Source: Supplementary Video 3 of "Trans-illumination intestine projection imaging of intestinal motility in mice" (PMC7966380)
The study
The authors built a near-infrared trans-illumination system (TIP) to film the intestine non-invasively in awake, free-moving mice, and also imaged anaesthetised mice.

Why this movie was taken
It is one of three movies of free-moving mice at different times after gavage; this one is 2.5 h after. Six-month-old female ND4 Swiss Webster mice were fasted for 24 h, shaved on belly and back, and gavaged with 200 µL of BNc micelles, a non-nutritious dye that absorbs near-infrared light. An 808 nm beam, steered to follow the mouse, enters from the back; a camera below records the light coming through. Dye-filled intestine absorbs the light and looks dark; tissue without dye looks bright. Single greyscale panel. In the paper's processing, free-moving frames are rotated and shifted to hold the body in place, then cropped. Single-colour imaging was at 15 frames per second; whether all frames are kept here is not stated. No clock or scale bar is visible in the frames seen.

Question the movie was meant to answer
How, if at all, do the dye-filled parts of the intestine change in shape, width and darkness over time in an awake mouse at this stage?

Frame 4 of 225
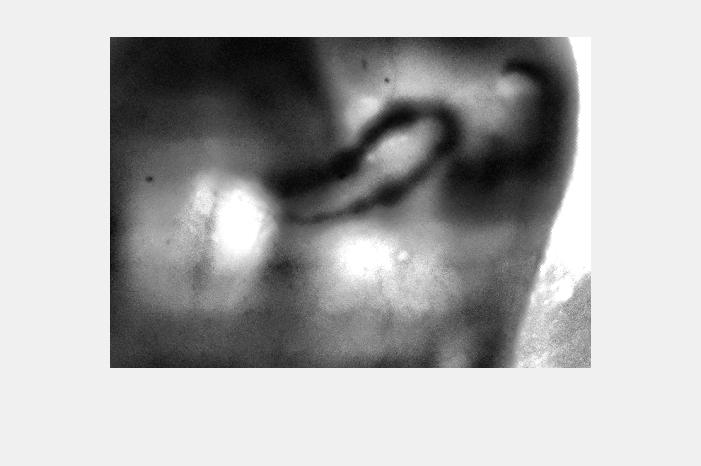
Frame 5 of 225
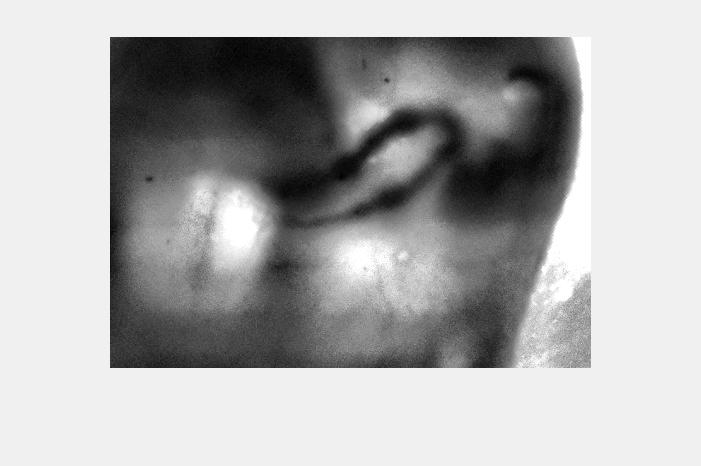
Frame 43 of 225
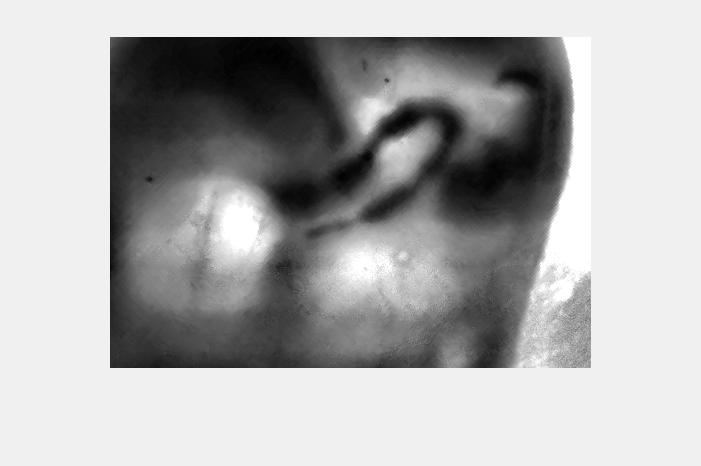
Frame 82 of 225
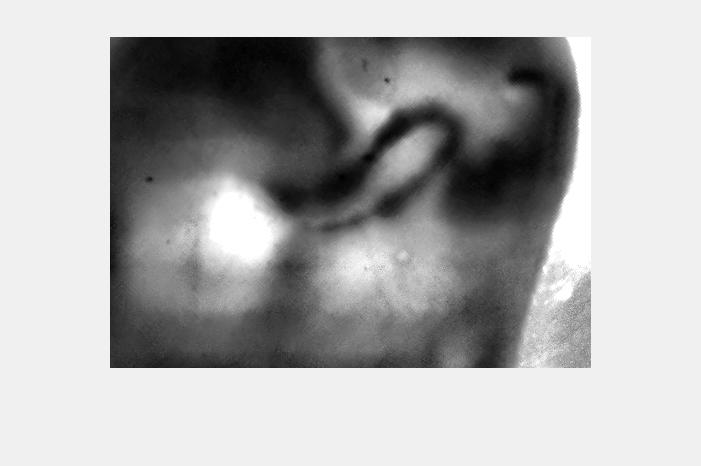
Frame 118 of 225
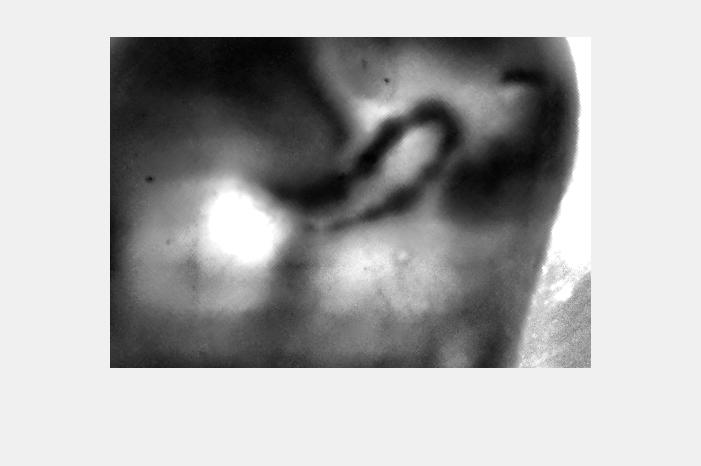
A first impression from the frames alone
Regularly spaced rings trade places with rings at the intervening sites, like a checkerboard in space and time. Frames show: at frames 43-45 the broad limb carries a neck near the crest and a second indentation farther out, with plump dye between them. By frame 58 and again at 116-118 the indentations lie at intermediate positions, and by 129 the beaded pattern with two indentations is back. Inference: closely spaced rings switching between two interleaved sets of sites is more ordered than independent local contractions would be. Established knowledge: in other work segmentation has been explained by slow-wave amplitude waxing and waning along the gut (PMC3989585). An awake, intact gut showing interleaved sites would be a useful test of that idea. What sets the ring spacing here is not explained by the background.

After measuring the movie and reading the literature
Gut rings alternate in an orderly, drifting lattice
In one awake mouse the gut pinches at regularly spaced points, then roughly half a cycle later at points in between, while each point creeps along the gut from cycle to cycle; the source paper already reports this as classic Cannon-type segmentation.

What cannot be tested here comes first: no electrical recording, nerve block or pacemaker block exists in these movies, so the cause of the pattern is inferred. One test also went against the two-rhythm account in Video 2.

The first reader saw constrictions on a dye-filled loop of an awake mouse swap with constrictions in between, like a checkerboard. The pixels bear this out. I straightened the loop, removed its breathing-like sway and mapped dye against position and time. Seventy rings form a staggered lattice: 54 pairs are separated by about 9 frames and +32 px, and 57 by about 15 frames and -22 px. Interleaved order exceeds shuffled controls (0.70 against a maximum of 0.40), with smaller margins in sub-regions. The frames the reader named fit. Spacing is not exact: rings firing together lie 53-92 px apart.

One part of the reading needs correction. These are not two fixed sets of sites. Rings return after about 24 frames displaced by about +10 px (58 pairs, none clearly backward), and 9 of 9 chains creep the same way, so one set moves into the other's positions within a few cycles. Switching and drift, which the reader set against each other, occur together.

Artefact is unlikely: body landmarks are stable, the sway is faster than the rings, and the uncorrected map has the same leading waves. A staggered lattice also appears in 2 of 3 other movies opened, the 70-minute awake movie and one limb of the anaesthetised mouse; the 21-minute movie shows continuous bands instead.

The pattern is Cannon's segmentation. A fast slow wave gated by a slower travelling rhythm is the likeliest cause. The implied slow rhythm moves at 0.46 px per frame, like the drift, but both figures come from the same lattice. A similar match holds in the anaesthetised movie; in the 70-minute movie the signs disagree, and in the anaesthetised one drift runs against the strongest wave. Nerve-driven or mechanical alternation remains possible.

The finding is already in the paper, which names this movie's pattern 'classic Cannon-type segmentation', plots it in Fig. 2b, describes a contraction appearing between the original ones for Fig. 3b, and proposes interacting fast and slow pacemaker waves. Opened papers state the same mechanism; the 2014 primary paper could not be opened. What remains is a step size and drift rate for one loop, a modest refinement.

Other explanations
1. Two fixed interleaved sets of sites (the literal first reading): about 3%. For: any half cycle looks like a swap. Against: 0 of the near-24-frame returns lie at -22 to -3 px while 58 pairs centre on +9.7 px; 9 of 9 chains drift the same way.
2. Neurogenic alternation, or a ring displacing dye and so setting up the next ring beside it: about 30%, alone or with slow waves. For: fits the fill-then-split sequence; cannot be excluded without nerve block; PMC3989585 says neural excitation is usually needed; the two-wave drift match fails in Video 2. Against: steady phase relations over 70 rings fit travelling rhythms readily.
3. Independent local contractions: below 1%. Against: 0.70 v control maximum 0.40; sub-region margins are smaller but never reversed.
4. Breathing sway or registration: below 1%. Against: different frequency and survival without correction.
5. Ordinary peristalsis: below 2% here. Video 1 under the same method gives continuous bands.

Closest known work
Nearest, opened: PMC7966380 (the source paper): same movie, same pattern, same proposed mechanism. Left as new: only the lattice step sizes and drift rate for one awake loop.
PMC3989585 (opened): segmentation by phase-amplitude coupling of slow waves with a low-frequency pacemaker; stationary or very short-distance contractions. A review, without awake imaging.
PMC7817771 (opened): mouse intestine ex vivo; slow-wave contractions become segmentation when a second stimulus-dependent pacemaker emerges.
PMC4885742, Huizinga 2014: attempted, not in the open collection. PMC4572367, Huizinga 2015, 'critical importance of propagation velocity': not opened, seen as a reference; by title it may already cover drift.
PMC2254420 (opened) and PMC4740389 (opened): the passages returned did not bear on this.

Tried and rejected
Fixed-threshold width map: saturates on the outer 80 px of the broad limb; replaced by relative absorbance. Single-site periodograms gave split peaks of about 20-32 frames; the 2D spectrum separated them. A general claim that drift follows the fast wave was dropped: Video 4 contradicts it and Video 2 is ambiguous. Conversion to mm was dropped for lack of a reliable scale. Oral-to-anal direction was not assigned.

